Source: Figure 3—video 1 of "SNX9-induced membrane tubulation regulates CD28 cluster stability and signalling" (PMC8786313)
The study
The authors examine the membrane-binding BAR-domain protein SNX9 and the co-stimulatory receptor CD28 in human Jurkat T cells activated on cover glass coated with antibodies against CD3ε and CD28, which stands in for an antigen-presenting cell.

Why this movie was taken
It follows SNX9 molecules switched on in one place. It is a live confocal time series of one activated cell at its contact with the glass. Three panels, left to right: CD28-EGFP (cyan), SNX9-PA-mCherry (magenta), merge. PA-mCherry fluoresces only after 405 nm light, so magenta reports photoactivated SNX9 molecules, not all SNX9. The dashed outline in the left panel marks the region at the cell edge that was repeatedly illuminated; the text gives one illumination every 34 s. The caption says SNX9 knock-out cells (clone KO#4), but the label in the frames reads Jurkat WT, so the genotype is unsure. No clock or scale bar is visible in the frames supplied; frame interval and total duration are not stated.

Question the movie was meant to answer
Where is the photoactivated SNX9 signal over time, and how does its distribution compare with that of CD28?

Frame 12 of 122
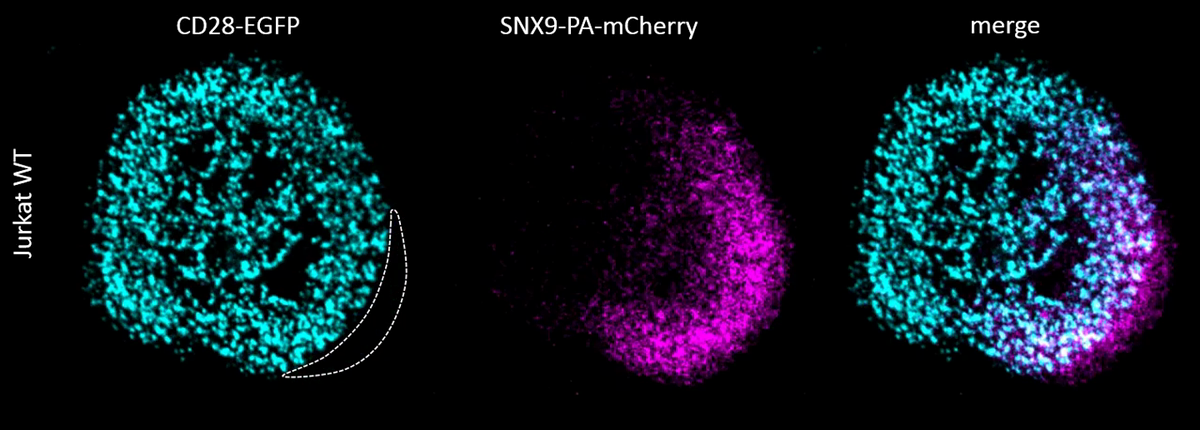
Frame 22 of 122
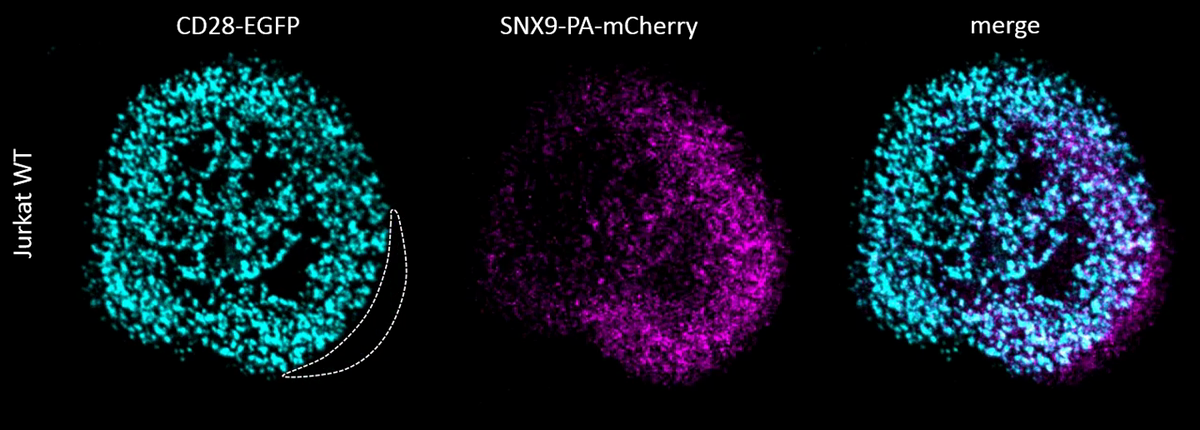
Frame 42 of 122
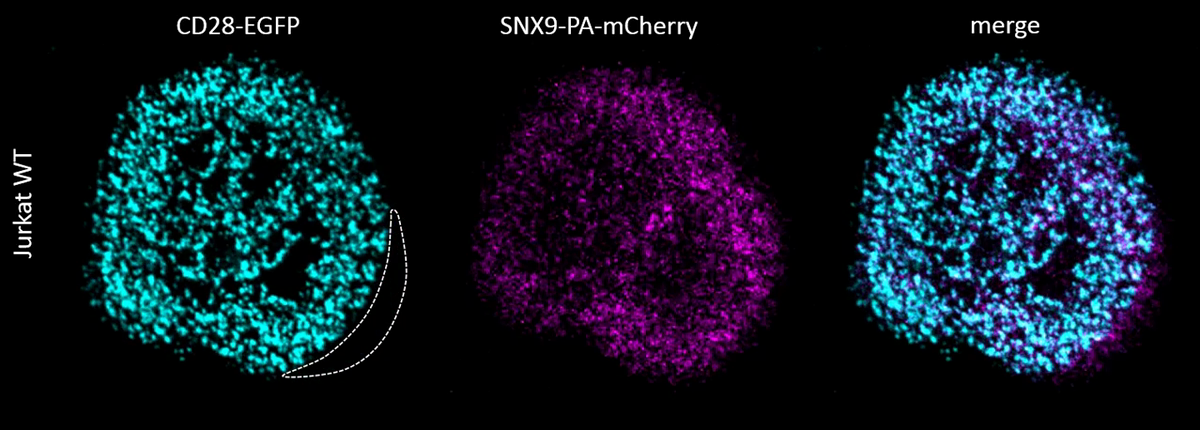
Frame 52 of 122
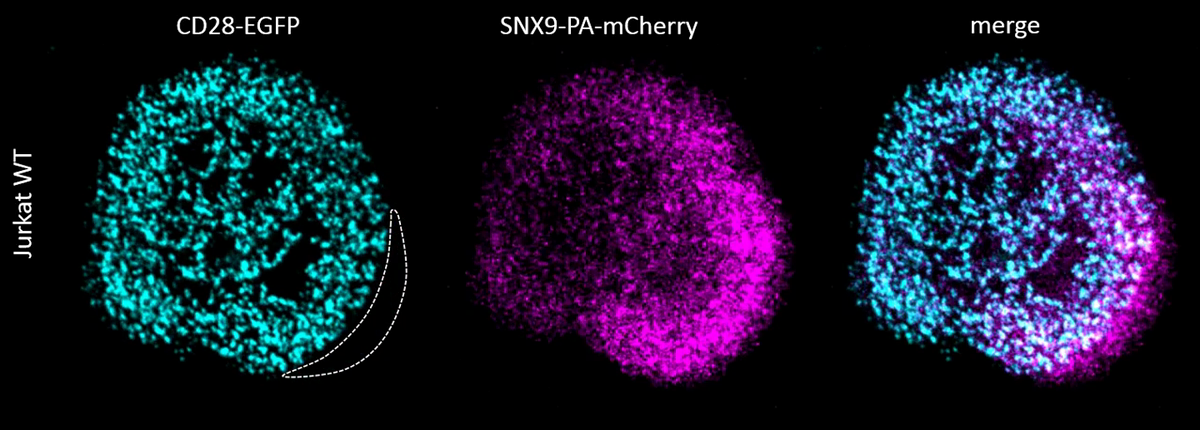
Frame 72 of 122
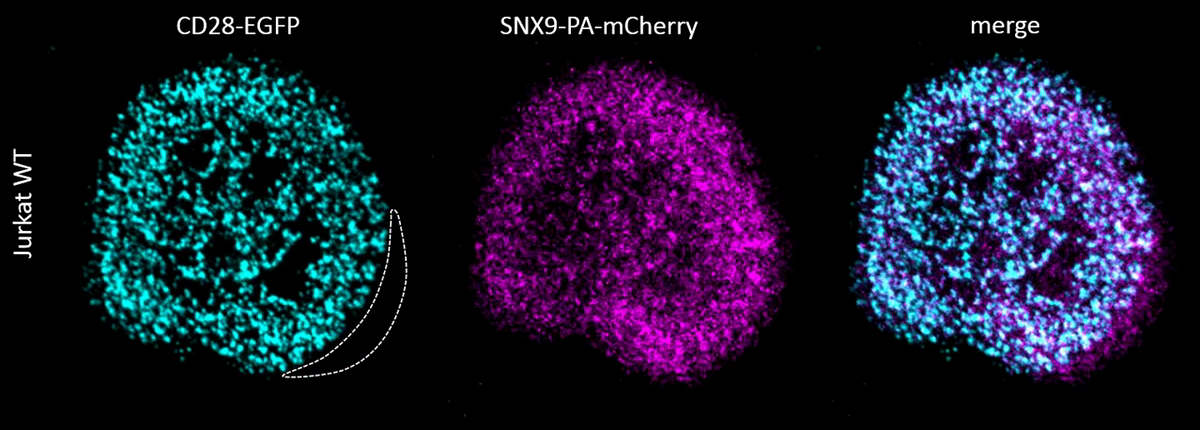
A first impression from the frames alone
SNX9 is enriched on fixed CD28 puncta as soon as it arrives and does not build up further. Frames: CD28 puncta keep their places throughout, while photoactivated SNX9 sweeps across the contact. Earlier measurements put SNX9 at about 1.4 to 1.7 times denser on puncta than between them, both after each flash and during dispersal. Inference: the ratio seems set within one image step and then stays level. That is what fast, reversible exchange on a stable CD28-associated platform would give, rather than slow irreversible loading or growing endocytic pits. A constant cytosolic background would also keep the ratio modest and hide slow binding.

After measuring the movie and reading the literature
SNX9 enrichment on CD28 spots appears at once
In one T cell, light-activated SNX9 is already about one and a half times brighter on stationary CD28 spots than beside them in the first image after activation, with no lasting build-up over roughly 90 seconds, which the authors' own Figure 3C already plots.

First, what could not be tested: no movie bleaches SNX9 on a cluster, follows single molecules, or photoactivates a mutant or an inert cytosolic protein. Fast reversible exchange is therefore an inference, and everything below about photoactivated SNX9 comes from one cell.

The observation holds. The movie has 12 different images, 11 of them after activation. CD28 spots stay in place. SNX9 is brighter on CD28 spots than beside them in 11 of 11 images and 827 of 829 tile-images; with the CD28 mask shifted 14 pixels this drops to 477 of 824. The ratio is 1.5 to 1.8. The static enrichment repeats in 2 of 2 other movies, one cell each.

There is no lasting climb. From the second to the last image the ratio rises in 13 of 74 tiles. A constant ratio seen through a subtracted black level reproduces the far-side curve, a 10% climb fits nearly as well, and 20% or more fits worse. 

Some measurements go the other way. Within each flash cycle the ratio rises slightly (29/44, 49/79, 42/79 tiles). Near the flash the rise reaches 20%, more than the constant model gives, and leaving out the bleached edge does not remove it; in pixels that never become bright it is irregular. A brightness-adjusted regression allows a rise of about 30%, but brightness and time cannot be separated there. The first far-side image is too dim to show what happens on arrival.

What it means stays open. Near the flash, molecules already on clusters are switched on too, so an instant ratio is not a binding rate. Fast exchange fits, and so does geometry: the authors' mask gives about 2-fold even for a mutant described as cytosolic (Fig 2H). TCR-zeta is only weakly enriched on SNX9 spots in one cell, which weakens the geometric account without removing it. A second, slower SNX9 pool would explain the sawtooth, on thin evidence.

The finding is in the paper. The text reports enrichment within 4 s and concludes rapid exchange; Fig 3C shows a ratio near 2.3 to 2.6 for 300 s, read by eye; Fig 3F shows no significant change over 10 min. What remains is a caution: off-cluster SNX9 is 55 to 67% of on-cluster signal in this display-scaled movie, blur included, so "strictly incorporated" is not shown by it.

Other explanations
1. Geometry, about 28%: CD28 spots hold more of any nearby protein, giving an instant, constant ratio without binding. For: the authors' mask still gives about 2-fold for the delta-PX mutant described as cytosolic (Fig 2H), and the ratios here are 1.5-1.8. Against: wild type gives about 3.5 by that mask; TCR-zeta is only weakly enriched on SNX9 puncta (1 cell). Missing: an inert cytosolic control.
2. Two pools, about 15%: a mobile pool plus a slower cluster-bound pool. For: the near-flash ratio dips at each flash and recovers 5-20%, also with the crescent excluded. Against: only 29/44, 49/79 and 42/79 tiles rise within a cycle, the third cycle hardly rises, and never-bright pixels are irregular. Detector saturation in the raw data cannot be checked.
3. Slow loading or growing pits, about 5%: a climb of 20% or more fits worse; few SNX9-positive vesicles in the paper (Fig 3-supp 2). A climb of about 10% is not excluded, nor up to 30% by the regression.
4. Bleed-through or compression as the whole effect, under 2%: magenta is about 0 before activation; the effect persists in separate panels.

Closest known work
Nearest: PMC8786313 (source, opened): same experiment, enrichment within 4 s, nearly level curves, exchange concluded. What is left here is only a punctum-scale ratio with a shifted-mask control and a bound on slow climb, in one cell.
PMC5481832 (opened, passages): SNX9 recruited late to clathrin-coated pits through phosphoinositides; same protein, different structure and timing.
PMC4040925 (opened, passages): stationary focal adhesions exchange components with cytosol, by FRAP; same principle, other proteins.
PMC7793866 (opened, one passage): PRL-1 membrane accumulation kept by dynamic exchange; other protein.
PMC7147113, PMC7870797 (opened by keyword, no match). PMC6763463 (not opened).

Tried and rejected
Merge-panel ratios: inflated (1.8-2.5), with a false same-image correlation absent in separate panels. My earlier argument that the far-side ratio of 2.1 at first arrival speaks against slow loading: withdrawn, because a constant ratio with black-level offset gives the same curve and the first image is nearly dark. My earlier statement that the bleached crescent is counted as off-cluster: withdrawn for my masks, only 6 pixels overlap. Bleached crescent as cause of the sawtooth: rejected. My first climb test used a large climb only; replaced by a graded one. Level-adjusted regression as proof of a rise: rejected as collinear, but reported. Fig 2-video 1 as a loading test: its ratio follows display level.

